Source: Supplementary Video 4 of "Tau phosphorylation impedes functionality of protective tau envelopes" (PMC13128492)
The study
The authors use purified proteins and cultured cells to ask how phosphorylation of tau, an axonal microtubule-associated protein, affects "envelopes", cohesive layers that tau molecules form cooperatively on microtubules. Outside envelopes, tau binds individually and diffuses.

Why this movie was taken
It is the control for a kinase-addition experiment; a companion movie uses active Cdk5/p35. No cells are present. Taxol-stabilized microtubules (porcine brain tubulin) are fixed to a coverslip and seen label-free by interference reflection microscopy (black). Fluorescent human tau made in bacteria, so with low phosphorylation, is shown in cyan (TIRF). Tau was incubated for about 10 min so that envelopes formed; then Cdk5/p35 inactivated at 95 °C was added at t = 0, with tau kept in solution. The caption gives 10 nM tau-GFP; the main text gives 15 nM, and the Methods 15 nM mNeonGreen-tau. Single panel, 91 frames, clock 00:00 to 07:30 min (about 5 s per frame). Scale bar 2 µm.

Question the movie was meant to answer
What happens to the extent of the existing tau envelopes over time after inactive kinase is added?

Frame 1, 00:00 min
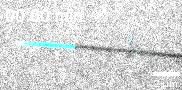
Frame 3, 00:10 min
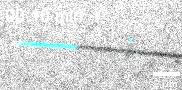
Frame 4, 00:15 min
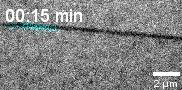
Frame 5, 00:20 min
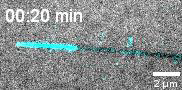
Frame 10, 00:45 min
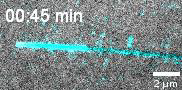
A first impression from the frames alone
Envelope growth after the addition is several-fold faster than its own history seems to allow. Seen: after about 10 min of assembly the envelope is a little over 4 µm long, and its inner edge is still within about 0.1 µm over the first 10 s. From about 00:20 to 03:15 that edge advances at roughly 1.7 µm/min. Inference: if the envelope began early in the incubation, 4 µm in 10 min averages only about 0.4 µm/min, close to the slow rate seen after 03:15. At the later rate, 4 µm would need only about 2.5 min, and the first 10 s should have shown almost 0.3 µm of growth. The addition step (fresh tau, mixing, or a buffer or ionic change) may therefore have temporarily favoured assembly. Late nucleation or a stochastic pause at t = 0 would also explain it. This matters because the control may not be neutral. It could hide a mild destabilising effect of the addition, or make the contrast with active kinase look larger.

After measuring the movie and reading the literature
Control addition reloaded tau, then the envelope grew
On the one microtubule shown in the dead-kinase control, no tau was visible outside the tau layer before the addition, tau loaded there within about 45 seconds after it, and the layer then grew fast; whether the addition caused that growth is untested.

The decisive tests, a long baseline and a plain-buffer addition, cannot be run on the published files, so what caused the growth is untested. Everything below concerns one microtubule.

The first reader's numbers hold on the movie clock. The edge moves 0.08 µm in the 10 s before the exchange, then 1.74 µm/min over frames 5-41, 0.49 over 41-58, and essentially stops over 58-79. Drift is negligible.

The argument from history is weak. Nine per cent of equally short windows in the fast phase are just as quiet. The envelope's start time is unknown. In Video 2 envelopes start at scattered times, grow and stall while lattice tau is steady. The main movie also has a second fast phase, about 1.2 µm/min after the stall, with no addition. Pauses and restarts need no trigger.

Better evidence that the addition changed something lies on the bare microtubule. Before the exchange, tau there is below the display floor. It then climbs over roughly 40 s to about 130-150 and decays to about 14 ahead of the edge. Simulated clipping would still show such a signal. Fig. 1f shows the same step in raw tau, but it is the same microtubule, not a repeat. In the one active-kinase example the lattice was loaded before the addition and emptied afterwards. The emptying may be the kinase at work; the different starting state is not.

I infer, at about 50%, that the exchange raised free tau near the surface. Three results count against this: Methods say tau was unchanged, speed does not follow lattice tau significantly, and the late burst came when lattice tau was lowest. By eye, the removal movies also begin with dark bare lattice.

The paper reports growth in this control and plots it as about +200% across 8 experiments, so growth is not new. I found no discussion of the lattice step and no no-kinase arm for this assay. In the removal assay, dead kinase differs from no kinase: disassembly is faster, fissures fewer. The addition is therefore not fully neutral there, though its effect on disassembly is destabilising.

Fig. 1e times match about 10 s per frame, the movie clock and Fig. 1f about 5 s, so absolute speeds may be half those given.

The paper's main conclusion stands, because active kinase removes the envelope outright in its example. What remains open is how much of the control's gain comes from the addition.

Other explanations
1. Ordinary bursts, stalls and late nucleation, unrelated to the addition (~35%). FOR: Video 2 MT2 edges grow early at 0.7-0.9 µm/min, stall, and the left edge resumes at 0.6-0.8 while lattice tau stays ~100-110; new envelopes start up to about frame 38. Main movie stalls and restarts at frames 58-88 with no addition. AGAINST: does not explain the lattice loading at the addition; Video 2 is 1.5 nM insect-cell dephospho-tau, and no clean edge there sustains 1.7 µm/min.
2. Buffer or ionic change raises tau affinity (~10%). FOR: stock added at tenfold dilution. AGAINST: in removal assays dead kinase gives faster disassembly than no kinase (Extended Data Fig. 3g, p = 0.0075). Not separable from free tau in this movie.
3. Display, focus or drift artefact (~5%). FOR: IRM background falls ~210 to ~130, frame 4 shifted, overlay clipped in the envelope. AGAINST: clipping simulation, Fig. 1f, drift of 0.02 µm/min.
4. Wrong clock: changes absolute speed by up to 2x, not the pattern.

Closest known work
Nearest opened: PMC13128492 (source). Same: growth after dead kinase is reported and plotted. Left as new: the lattice-tau step at the addition on one microtubule, its opposite sign in the active example, the stall and restart, and the clock conflict.
PMC13619133 (opened by keyword): tau hyperphosphorylation and cooperative binding; no boundary-growth speed in passages returned.
PMC13714281 (opened by keyword): phosphorylation patterns and envelopes; none in passages returned.
PMC9613621 and PMC6748660 (numbers recalled from memory for Siahaan 2022 and Tan 2019): not in the open collection, so concentration-dependent growth there is an untested lead.

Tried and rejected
- Lattice tau alone sets edge speed: rejected (late burst with lattice ~14; correlation p = 0.09).
- Clipping hides pre-addition lattice tau: rejected by simulation.
- Stage drift: rejected.
- Fixed-window lattice rise in frames 79-91: discarded, the edge enters the window; remeasured ahead of the edge.
- Video 2 MT3 speeds: discarded, thresholding jumps and neighbouring envelopes merge.
- Videos 5, 6: tau removal, inspected by eye only. Video 1 opened, not analysed.

